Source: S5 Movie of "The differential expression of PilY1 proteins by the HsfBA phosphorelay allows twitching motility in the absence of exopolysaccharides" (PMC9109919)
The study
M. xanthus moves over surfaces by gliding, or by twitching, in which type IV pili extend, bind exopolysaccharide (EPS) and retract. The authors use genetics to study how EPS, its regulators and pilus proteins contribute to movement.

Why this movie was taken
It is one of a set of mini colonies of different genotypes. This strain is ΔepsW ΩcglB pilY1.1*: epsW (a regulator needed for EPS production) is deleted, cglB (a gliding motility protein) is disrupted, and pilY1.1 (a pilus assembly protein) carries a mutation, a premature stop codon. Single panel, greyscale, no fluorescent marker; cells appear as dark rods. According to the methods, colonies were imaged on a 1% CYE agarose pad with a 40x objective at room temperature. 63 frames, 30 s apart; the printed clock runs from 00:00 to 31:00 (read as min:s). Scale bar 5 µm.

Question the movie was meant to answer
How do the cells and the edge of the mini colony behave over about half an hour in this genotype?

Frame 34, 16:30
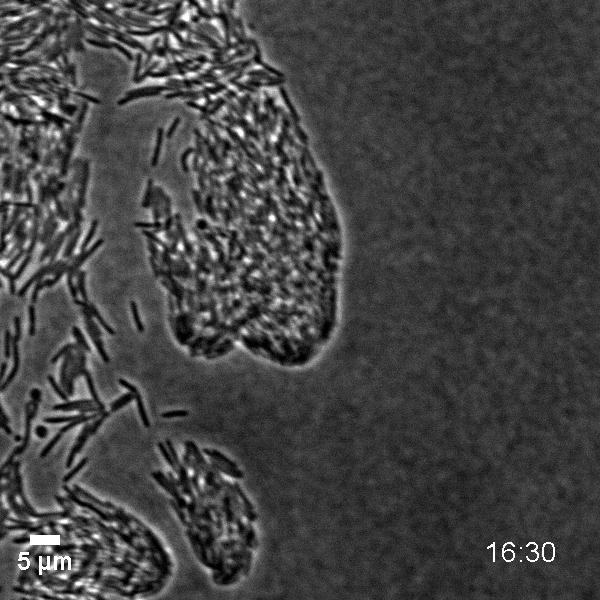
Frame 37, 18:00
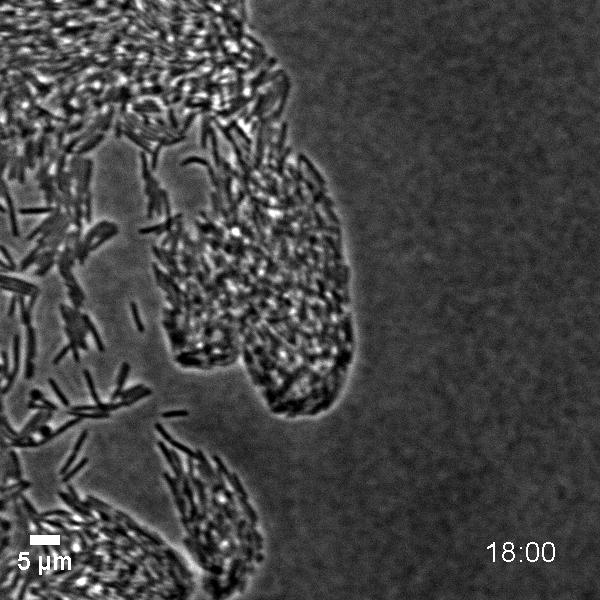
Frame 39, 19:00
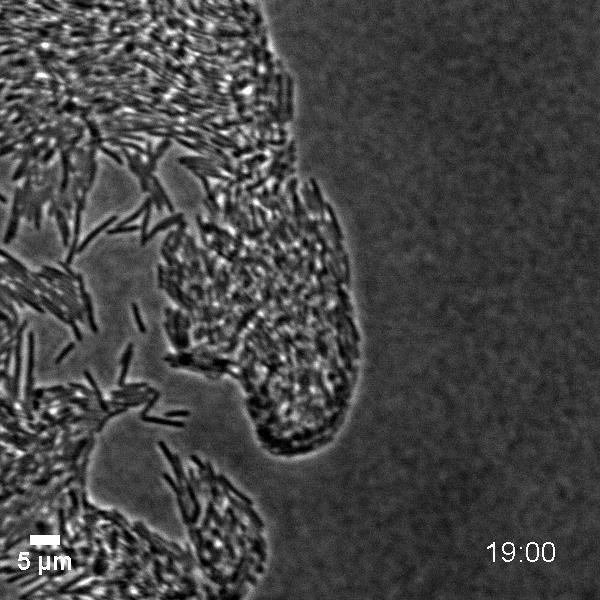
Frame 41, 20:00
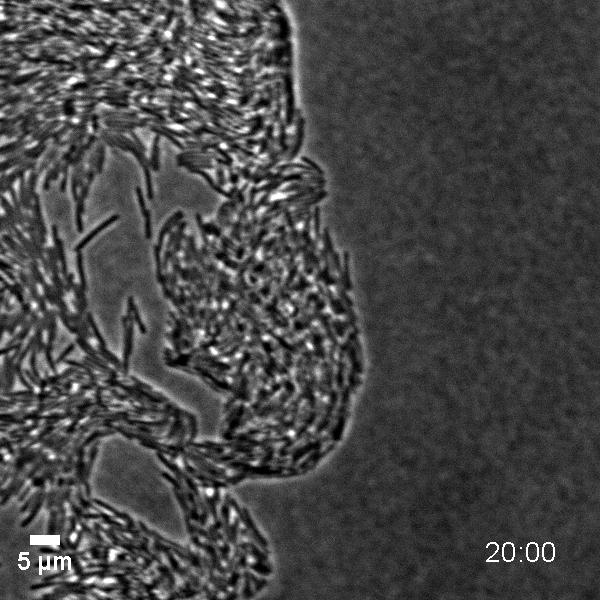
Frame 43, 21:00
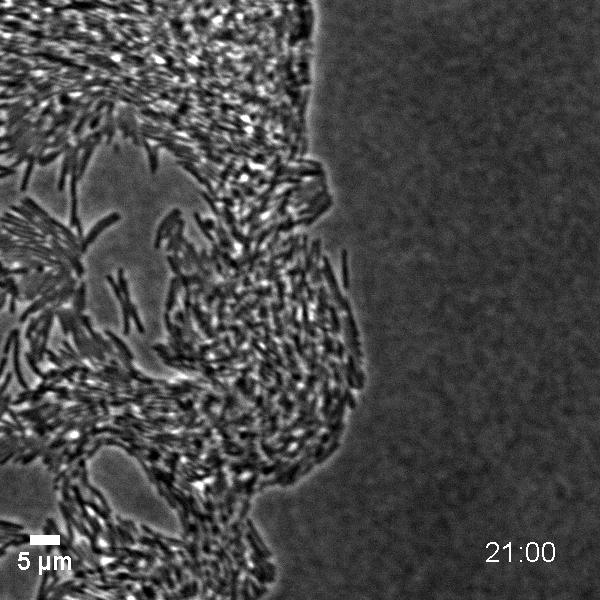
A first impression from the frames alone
Round bodies stay pinned while streams pass, and cell columns sometimes end on one of them. The body above the pocket stays within about 1 µm from about 21:30 to 31:00, and probably from 19:00. A second body at the neck, which the notes do not single out, holds its place from about 21:00 to 29:00 (a similar spot is there from 16:30) and shifts only 1-2 µm by 31:00. Dense streams, fans and an opening sheet pass both. An earlier interior body is also nearly still from about 02:30 to 14:30, then is displaced around 15:30. At 24:30-26:00 a column of rods runs straight from the upper body to the pocket raft, and at 31:00 rods again converge on it. Inference: these may be rounded or damaged cells stuck firmly to the agar that serve as fixed pilus anchors in an EPS-poor colony. They would then help set where bridges form. Cells could also converge there by chance or simply be obstructed.

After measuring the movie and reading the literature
Round cells lodge, then get swept along
In one bacterial colony movie, a few round dark bodies sat still for minutes while rod-shaped neighbours streamed past, but three of the four followed were also seen to move several micrometres, and rods did not point at the three tested more than at random places.

What these round dark bodies are, and whether pili bind them, cannot be tested here: there is no dye, depth or labelled pilus. What can be tested is whether they stay, whether they move, and whether rods converge on them.

They do stay. The upper body keeps its place with 0.35 µm RMS from 21:00 to 31:00, the neck body 0.58 µm from 16:30 to 25:30, and an early body 0.19 µm from 08:00 to 14:30, while the cells around them change. Frames are not repeated and drift is small after the start.

But three of four bodies also move. The neck body came in with the swarm, covering 3.7 and 4.5 µm in successive 30 s steps while the front advanced about 3 µm. It stopped as the front itself slowed, so its stopping alone does not prove sticking; it then stayed while the lobe went on. The early body was swept off from frame 31, and a fourth hopped 2 to 4 µm several times. That one looks ring-like in frames 18-19 and may be a coiled rod. The upper body never moved in frames 38-63; it may be the early body re-lodged, which is inferred.

Rods do not point at the bodies more than at random places of similar cell cover: none of three tracks passes (p 0.45, 0.32, 0.93), while the same measure reads 0.49 to 0.72 on asters. Against this, a tighter ring on few pixels gave the neck body p 0.022, and two of 70 single frames named here reach p 0.04. The column at 23:30-26:00 is one event: it first ended 5 µm short of the upper body, met it for about six frames, then detached and left it unmoved. Rare, brief contacts are not excluded.

Two of three measured bodies are 1.7 µm wide, twice a rod; the third is 1.3 µm. Rounded cells fit best, as inference. Upright tethered rods, commoner in EPS-minus strains (PMC4731782), remain possible for the third.

By eye, one similar dot lies in each of two of five other movies: S1, the parent, where it holds still, and S4, where it drifts about 5 µm. So such dots are not peculiar to this genotype. The source-paper passages and Figs 1, 2, 5, 6 do not mention them. What is left as new is a small description: round bodies that sit and are carried. The anchoring claim is not supported.

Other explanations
1. Pilus anchors that set where bridges form. For: 1 column meets A for about 6 frames; tight-ring N p 0.022; EPS low (about 12% of wild type, Fig 2B); pili can bind non-EPS surfaces (PMC3016331). Against: 0 of 3 in the controlled test; the column ended short of A first and left later; 3 of 4 bodies move. About 0.08.
2. Rods standing upright. For: EPS-minus cells stand more often and then stop moving sideways (PMC4731782); N (1.3 µm) and the S1 dot fit less badly; a defocused upright rod could look wide. Against: A and E1 about twice rod width; not seen to fall into a rod; that study used methylcellulose on polystyrene. About 0.2.
3. Inert debris or particle. For: immobility. Against: carried among cells in focus; two bodies of equal size. Not tested by dye. About 0.15.
4. Coiled or looped rods. For: E2 ring-like in frames 18-19; U-shaped cells elsewhere. Against: A and E1 stay filled discs. About 0.05 for A and E1.
5. Permanently stuck to agar. Against: N, E1 and E2 moved; A alone never did in frames 38-63.
6. Image artefact. Rejected: bodies move independently, frames all differ.

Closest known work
Nearest opened: PMC4731782 (passages): EPS-minus M. xanthus cells stand upright and tethered, without lateral movement, more often than EPS-plus cells. Same: stationary compact objects in an EPS-poor strain. Differs: single rods in methylcellulose on polystyrene; here two bodies are twice rod width, inside swarms on agar.
PMC3016331 (opened, a check, passages): polystyrene can replace EPS as pilus anchor, but a general anchoring surface does not restore coordinated group movement. Same: non-EPS anchoring. Differs: no round bodies.
PMC8131026 (abstract only): explosive lysis in P. aeruginosa biofilms; a lead, other species, no lysis seen here.
Left as new: only the description that round bodies in these colonies both sit still and get moved by the swarm. Three searches returned nothing describing it, which is weak evidence of absence.

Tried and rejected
Disc template matching: too many false hits in dense sheets. Rescaled disc detector: found A, N, E1 but also rod tips and missed the S1 dot, so strain densities dropped. First alignment test crashed; the second used too strict a darkness cut (7-9% of pixels), gave N p 0.022 and an indecisive aster scan; replaced by a wider ring with clear positive controls. The change was made after seeing the N result, so that result is reported with the rest. Backward tracking of E1 before frame 17 jumped to other cells and was not used. S4 automatic track jumped after frame 35; later positions read by eye. Ordinary rods as pinned controls: centroid RMS 0.8 µm and 1.1 µm (only 4 detections for the second) from poor segmentation, so no clean comparison; yet one rod kept frame-to-frame correlation mostly 0.8-0.96, so standing still is not peculiar to round bodies.

